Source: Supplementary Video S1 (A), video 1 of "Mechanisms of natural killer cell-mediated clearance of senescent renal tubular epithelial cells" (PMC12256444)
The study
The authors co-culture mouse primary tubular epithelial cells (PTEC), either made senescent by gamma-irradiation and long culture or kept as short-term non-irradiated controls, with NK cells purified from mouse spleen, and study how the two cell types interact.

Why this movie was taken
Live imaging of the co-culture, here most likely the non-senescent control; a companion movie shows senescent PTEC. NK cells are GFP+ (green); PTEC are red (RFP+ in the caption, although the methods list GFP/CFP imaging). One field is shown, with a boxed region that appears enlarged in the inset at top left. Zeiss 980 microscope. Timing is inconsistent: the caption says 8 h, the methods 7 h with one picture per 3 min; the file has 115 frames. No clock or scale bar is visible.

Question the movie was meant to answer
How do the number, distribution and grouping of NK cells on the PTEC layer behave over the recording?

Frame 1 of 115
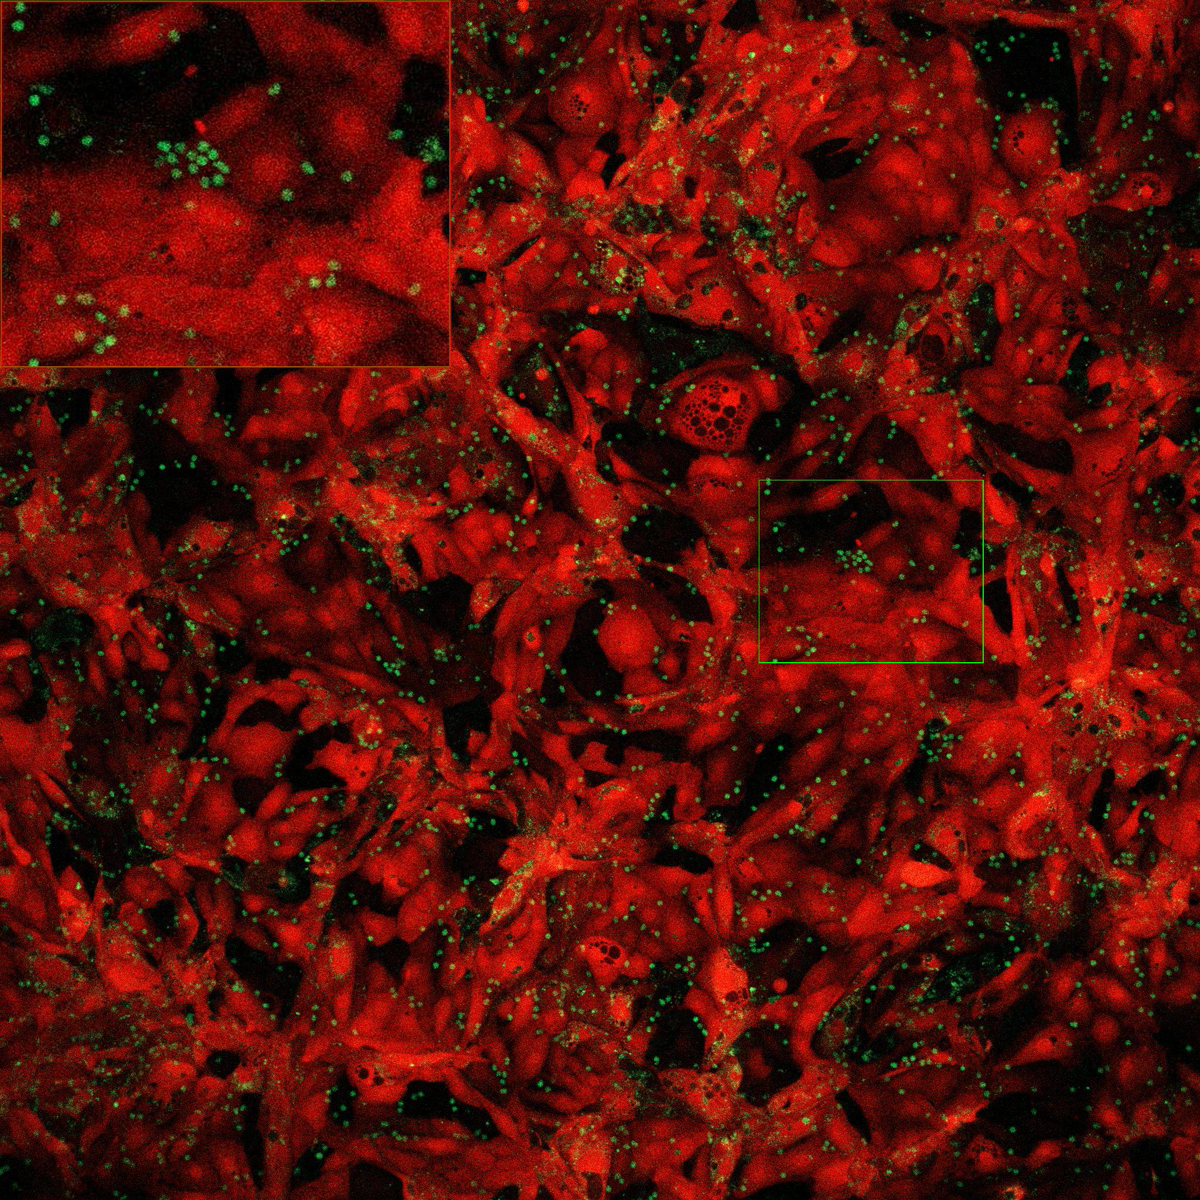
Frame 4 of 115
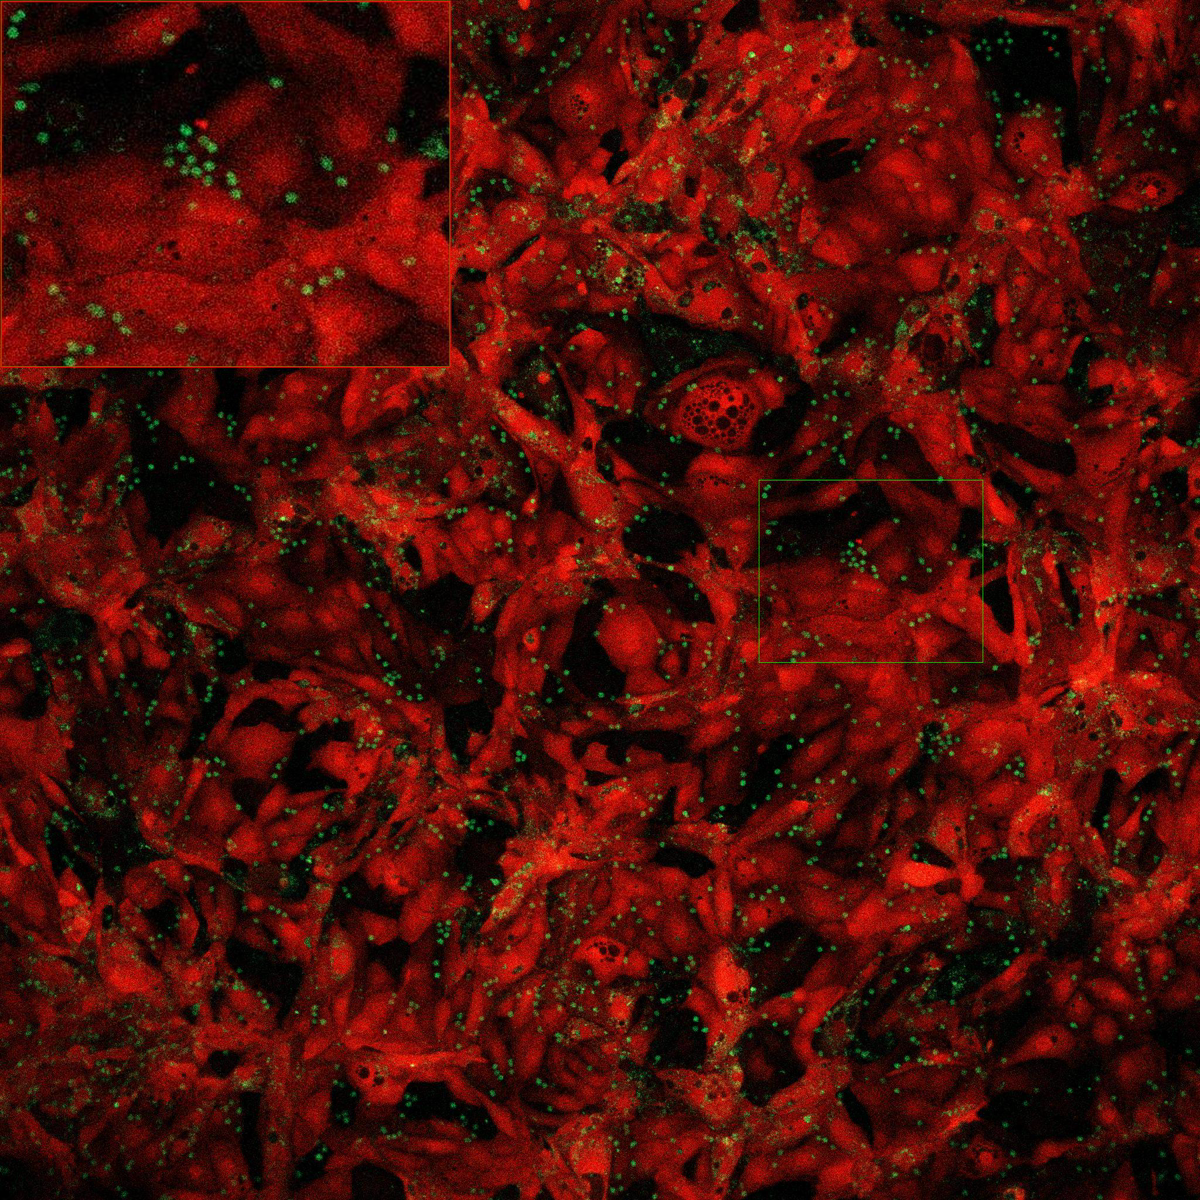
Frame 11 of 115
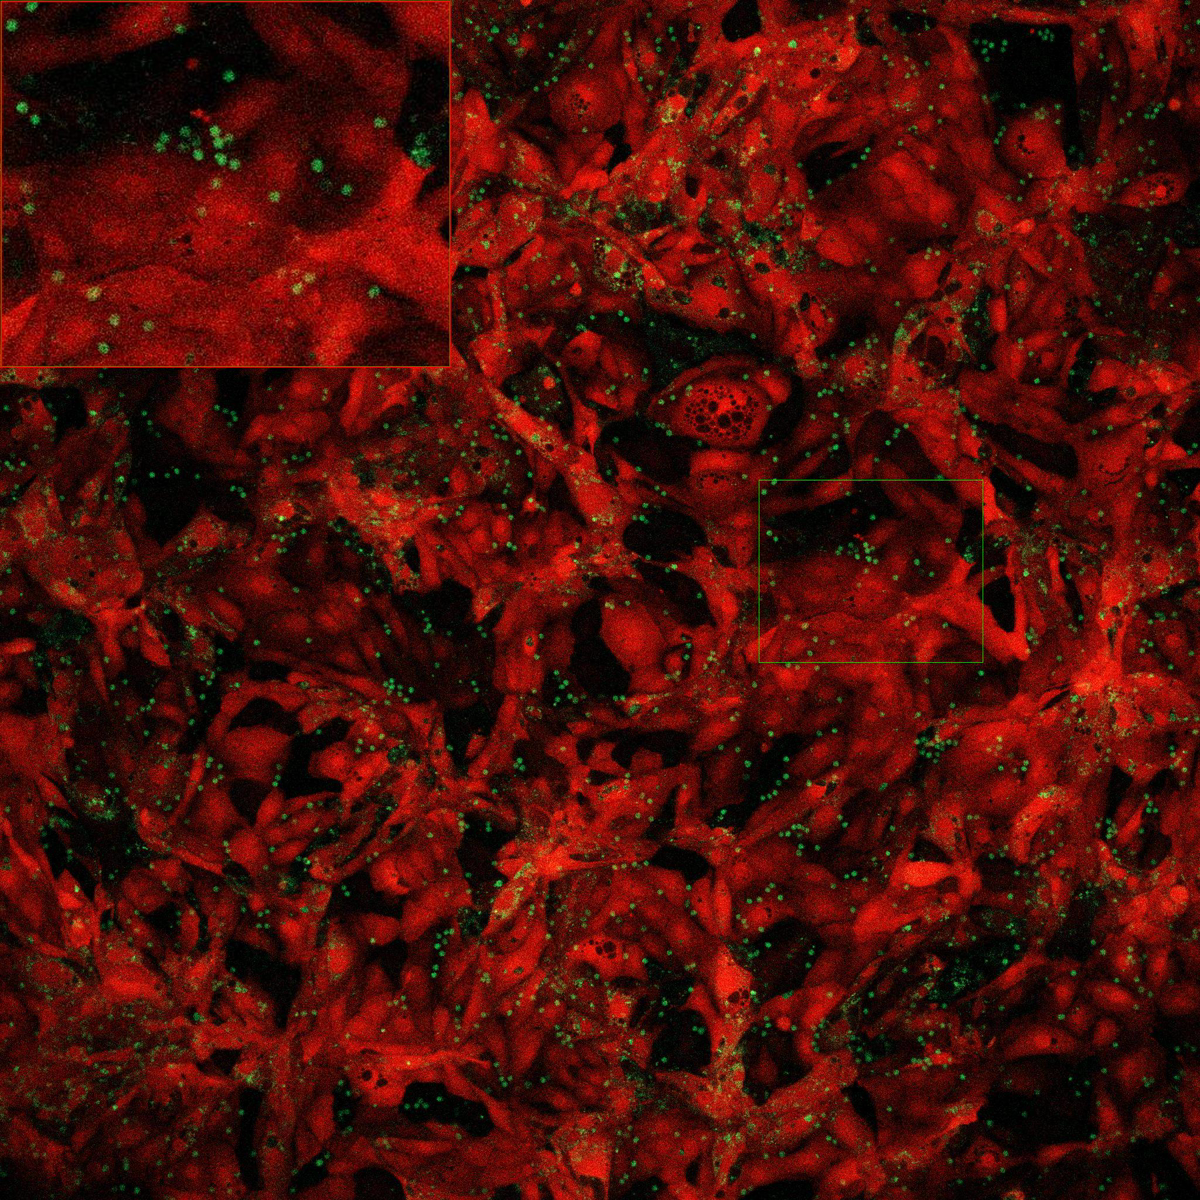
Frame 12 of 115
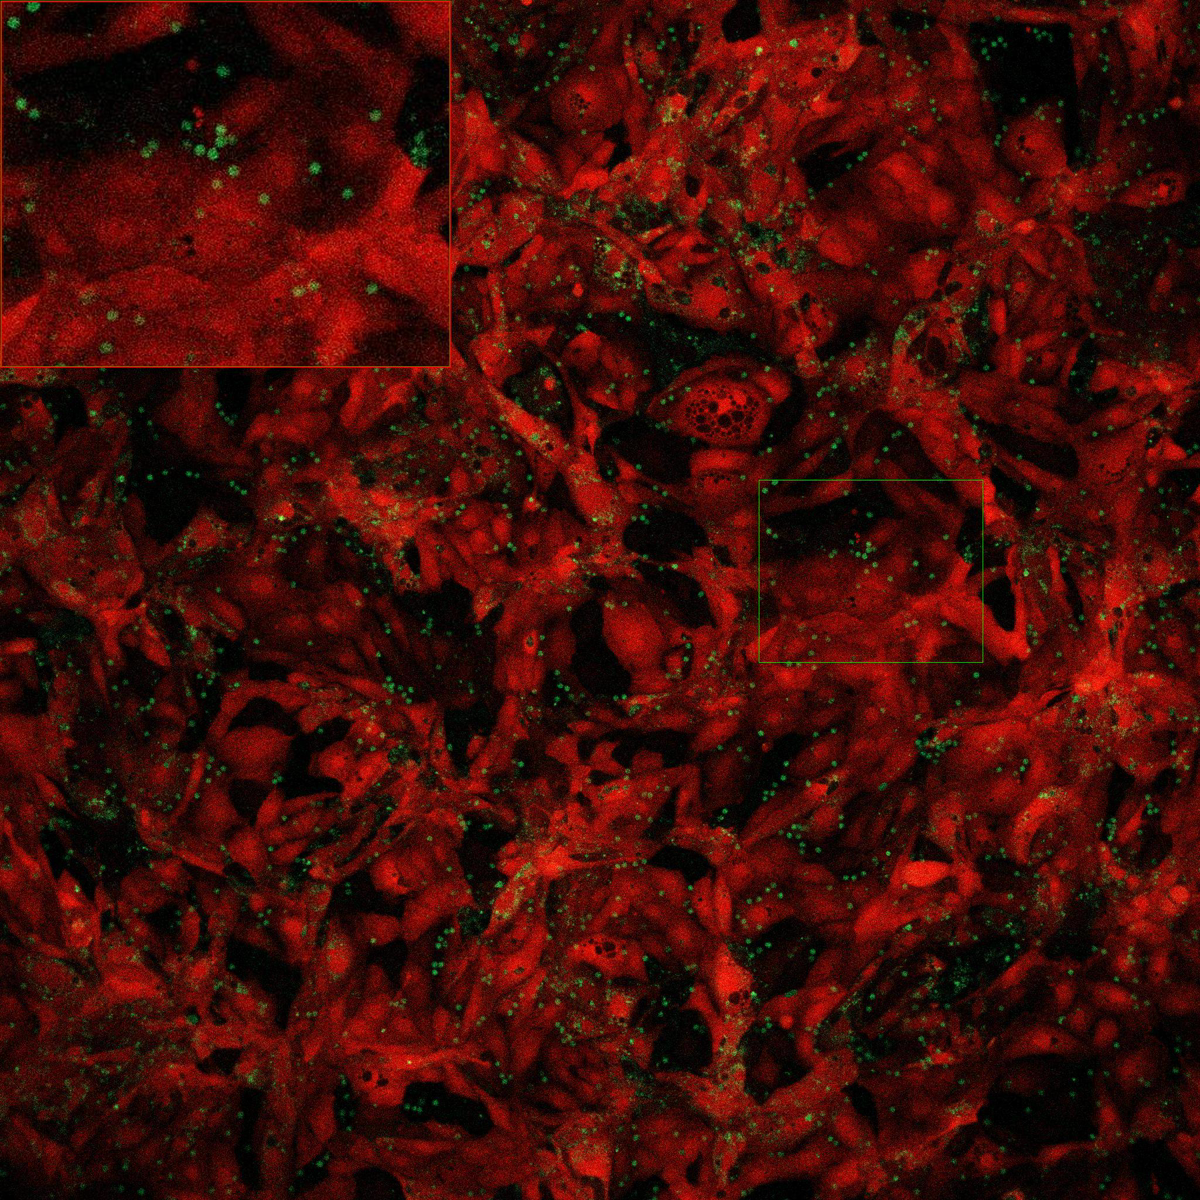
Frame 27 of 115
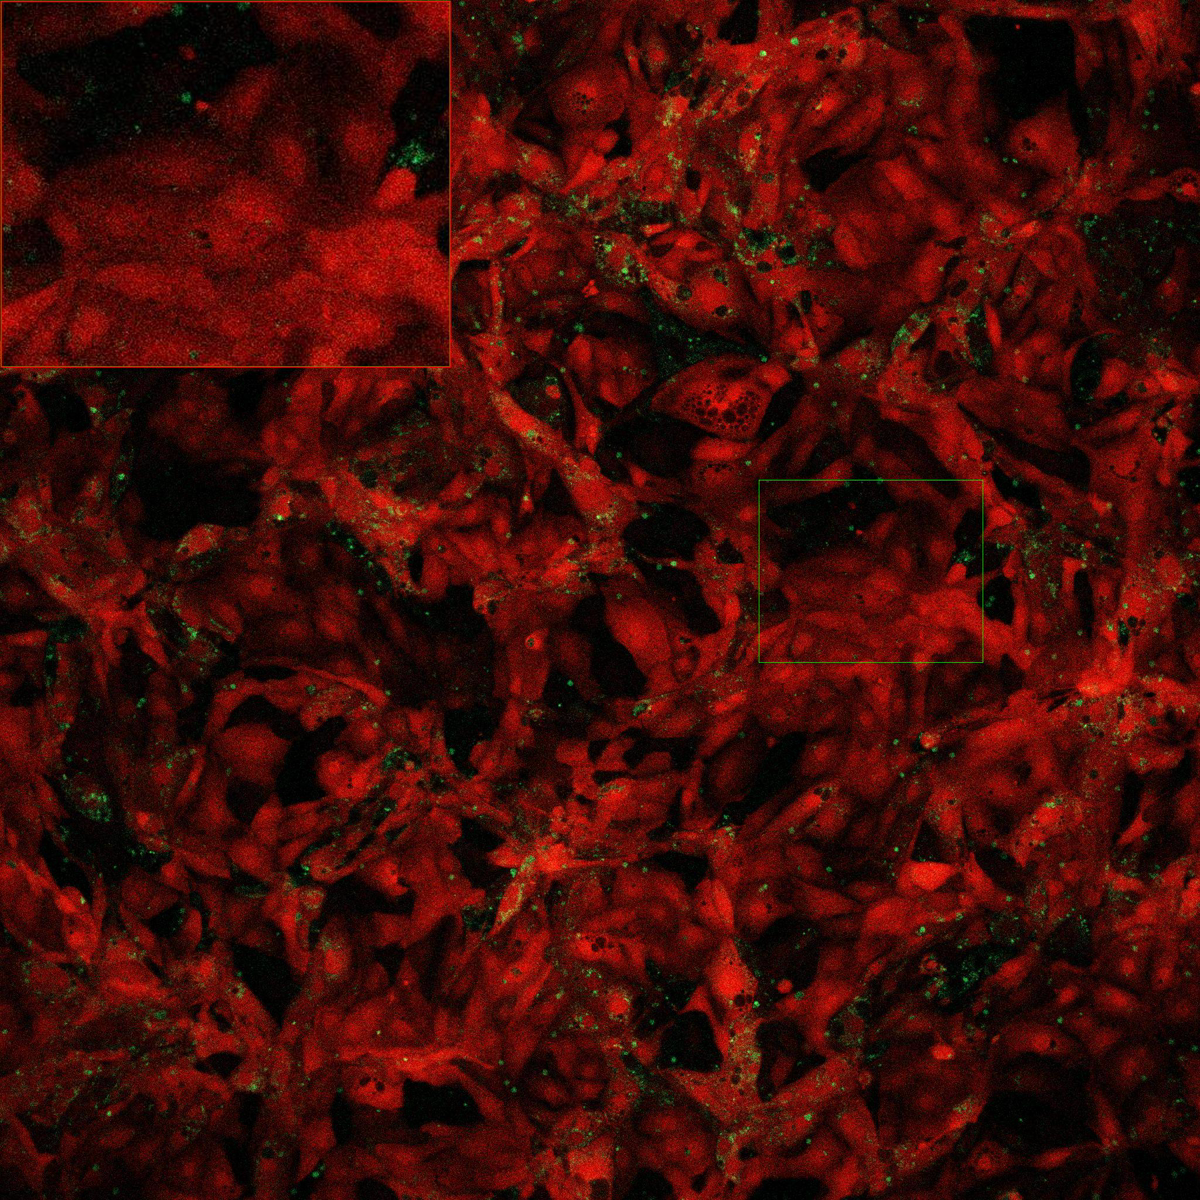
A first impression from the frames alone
NK loss starts slowly, then becomes steep and nearly complete, whatever surface lies beneath. Seen in frames: most NK cells remain through about frame 11, about half are gone by frame 18, nearly nine in ten by frame 27 and almost all by frame 33, about equally over epithelium and gaps. Inference: a slow start followed by a steep fall suggests a shared clock (cytokine withdrawal, handling or temperature stress, light dose, a soluble epithelial factor) more than independent target encounters, which should give steadier loss that depends on contact. If the companion movie keeps its NK cells longer under matched conditions, the useful question becomes NK survival or retention, not only attraction.

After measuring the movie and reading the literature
NK cells vanish slowly at first, then quickly
In the one movie of non-senescent kidney cells, most green natural killer cells stay for the first tenth of the recording, then go dark one by one at a rising rate until about 6-7% are left by frame 33 of 115, over epithelium and gaps alike, slightly sooner over the gaps.

The tests that would name the cause cannot be run here: there is no death dye, no z-stack, no live imaging of NK cells alone, and one field per condition. What follows is a description of one movie, with a limited inference.

The loss is real. NK cells are uniform bright discs that move slightly and are separable from fixed green granules. After granule removal and gain correction, 85-91% remain at frame 11, 55-63% at frame 18, 17-21% at frame 27 and 6-7% at frame 33, over four thresholds. A constant loss rate from the first frame fits worse at all four. The image dims in steps, and the step at frame 12 exaggerates a drop there, but allowing a free step does not rescue the constant-rate curve. Loss per remaining cell rises about tenfold by frames 21-25 and shows no clear further rise.

Loss happens everywhere: all eight counted tiles decline, one well ahead. It is not faster over red cells. It is modestly faster over gaps, at all five times compared, for example 0.47 against 0.71 left at frame 16 and 0.15 against 0.22 at frame 27. So "whatever surface" is right as a broad statement but not exact.

Single cells tell more. Of 358 clean isolated losses, 327 took three frames or fewer, and a disc reappeared nearby in 12. Cells dim in place. Neighbours are no more synchronised than shuffled times. This argues against bleaching and general focus drift, as does unchanged red texture. It fits membrane failure with GFP escaping, but a cell leaving the thin optical section for good would look the same. Green puncta barely increase, giving no sign of uptake by the epithelium.

In the companion movie NK cells decline slowly, with 585 of 949 counts at frame 31 and 327 at the end. Handling or light common to both cultures is therefore unlikely to be the whole cause, unless batch or settings differed. PTEC cover is also visibly lower there, a serious confounder. A rising loss rate can come from a shared delay or from several hits per cell, so the shared clock is only partly supported.

The paper already reports the decrease and the longer survival with senescent cells, and shows start and end images; its other figures and Figure S1 show no NK time course. Delayed NK death after handling, relieved by cytokines, is known for thawed human cells. What remains new is a kinetic description of a reported effect, in one field.

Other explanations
1. Departure from the optical section, by floating off or crawling beneath (about 28%). For: disc dims over about 2 frames with slight broadening; only one plane recorded. Against: no sideways jump; reappearance 12 of 358; loss also over gaps. Permanent departure would look the same, so it is not excluded.
2. Uptake by PTEC (about 7%). For: hepatocytes are reported to engulf live lymphocytes (abstract). Against: green puncta rise 1137 to about 1370, mostly explained by the smaller masked area (31% to 21%); loss is not faster over red cells. Quenched GFP would be missed.
3. Focus drift (about 8%). For: a step at frame 12, and NK cells fell 6% more than red there. Against: fine red texture flat at about 0.15 and frame-to-frame red correlation 0.993-0.995; neighbours do not vanish together.
4. Bleaching or display scaling as main cause (<3%). Against: 327 of 358 losses are abrupt; a free step at frame 12 does not rescue the exponential.
5. Light damage or handling (about 4% as the sole clock). Against: slower loss in Video 2, but laser settings, batch and delay before imaging are not given.
6. Killing or loss at a constant rate needing contact with red cells: not supported by loss shape or substrate counts.

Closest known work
PMC12256444 (source, opened): nearest. Same loss and same contrast with senescent PTEC, as endpoints. Left as new: only the delayed, accelerating time course, the abrupt single-cell loss, and the lack of faster loss over red cells.
PMC11087472 (opened): thawed human NK cells show caspase activation from 4 h, dye uptake after 12 h and about 75% death in 24 h, relieved by IL-15+IL-18 pretreatment. Same: delayed NK loss after handling. Differs: human, cryopreserved, slower, no epithelium.
PMC5349579 (opened): NK cells enter stellate LX-2 cells and become apoptotic. Differs: contact-dependent uptake, for which this movie gives no positive sign.
PMC8954966 (opened): human NK cells pre-grown with IL-2, on senescent fibroblasts; passages read report target killing, not NK loss.
PMC7057271 (abstract only): hepatocytes engulf live CD4 T cells.
The searches run found no paper plotting this NK loss curve on renal epithelium; they cover open titles and abstracts only.

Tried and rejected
Only 8 static granules were usable as a brightness reference, too noisy. A static mask from frames 45-70 forced late counts to zero; replaced. Linked track lifetimes broke at crossings (median about 10-13 frames, shorter than counts) and gave an apparent long life on the brightest red (42 cells); at frame 27 fixed-time counts gave only 0.12 left there, so this was dropped. Earlier single-cell totals (275 and 485) counted some cells more than once and are replaced by 358 clean unique events. Video 2 single-cell loss times are mostly tracker failure because cells move about 5 px per frame, so abrupt loss has no control there. Video 2 red gain was not used. The shifted-position reappearance test samples crowded areas, so it shows only that the test can detect discs. First detection run returned nothing, redone.

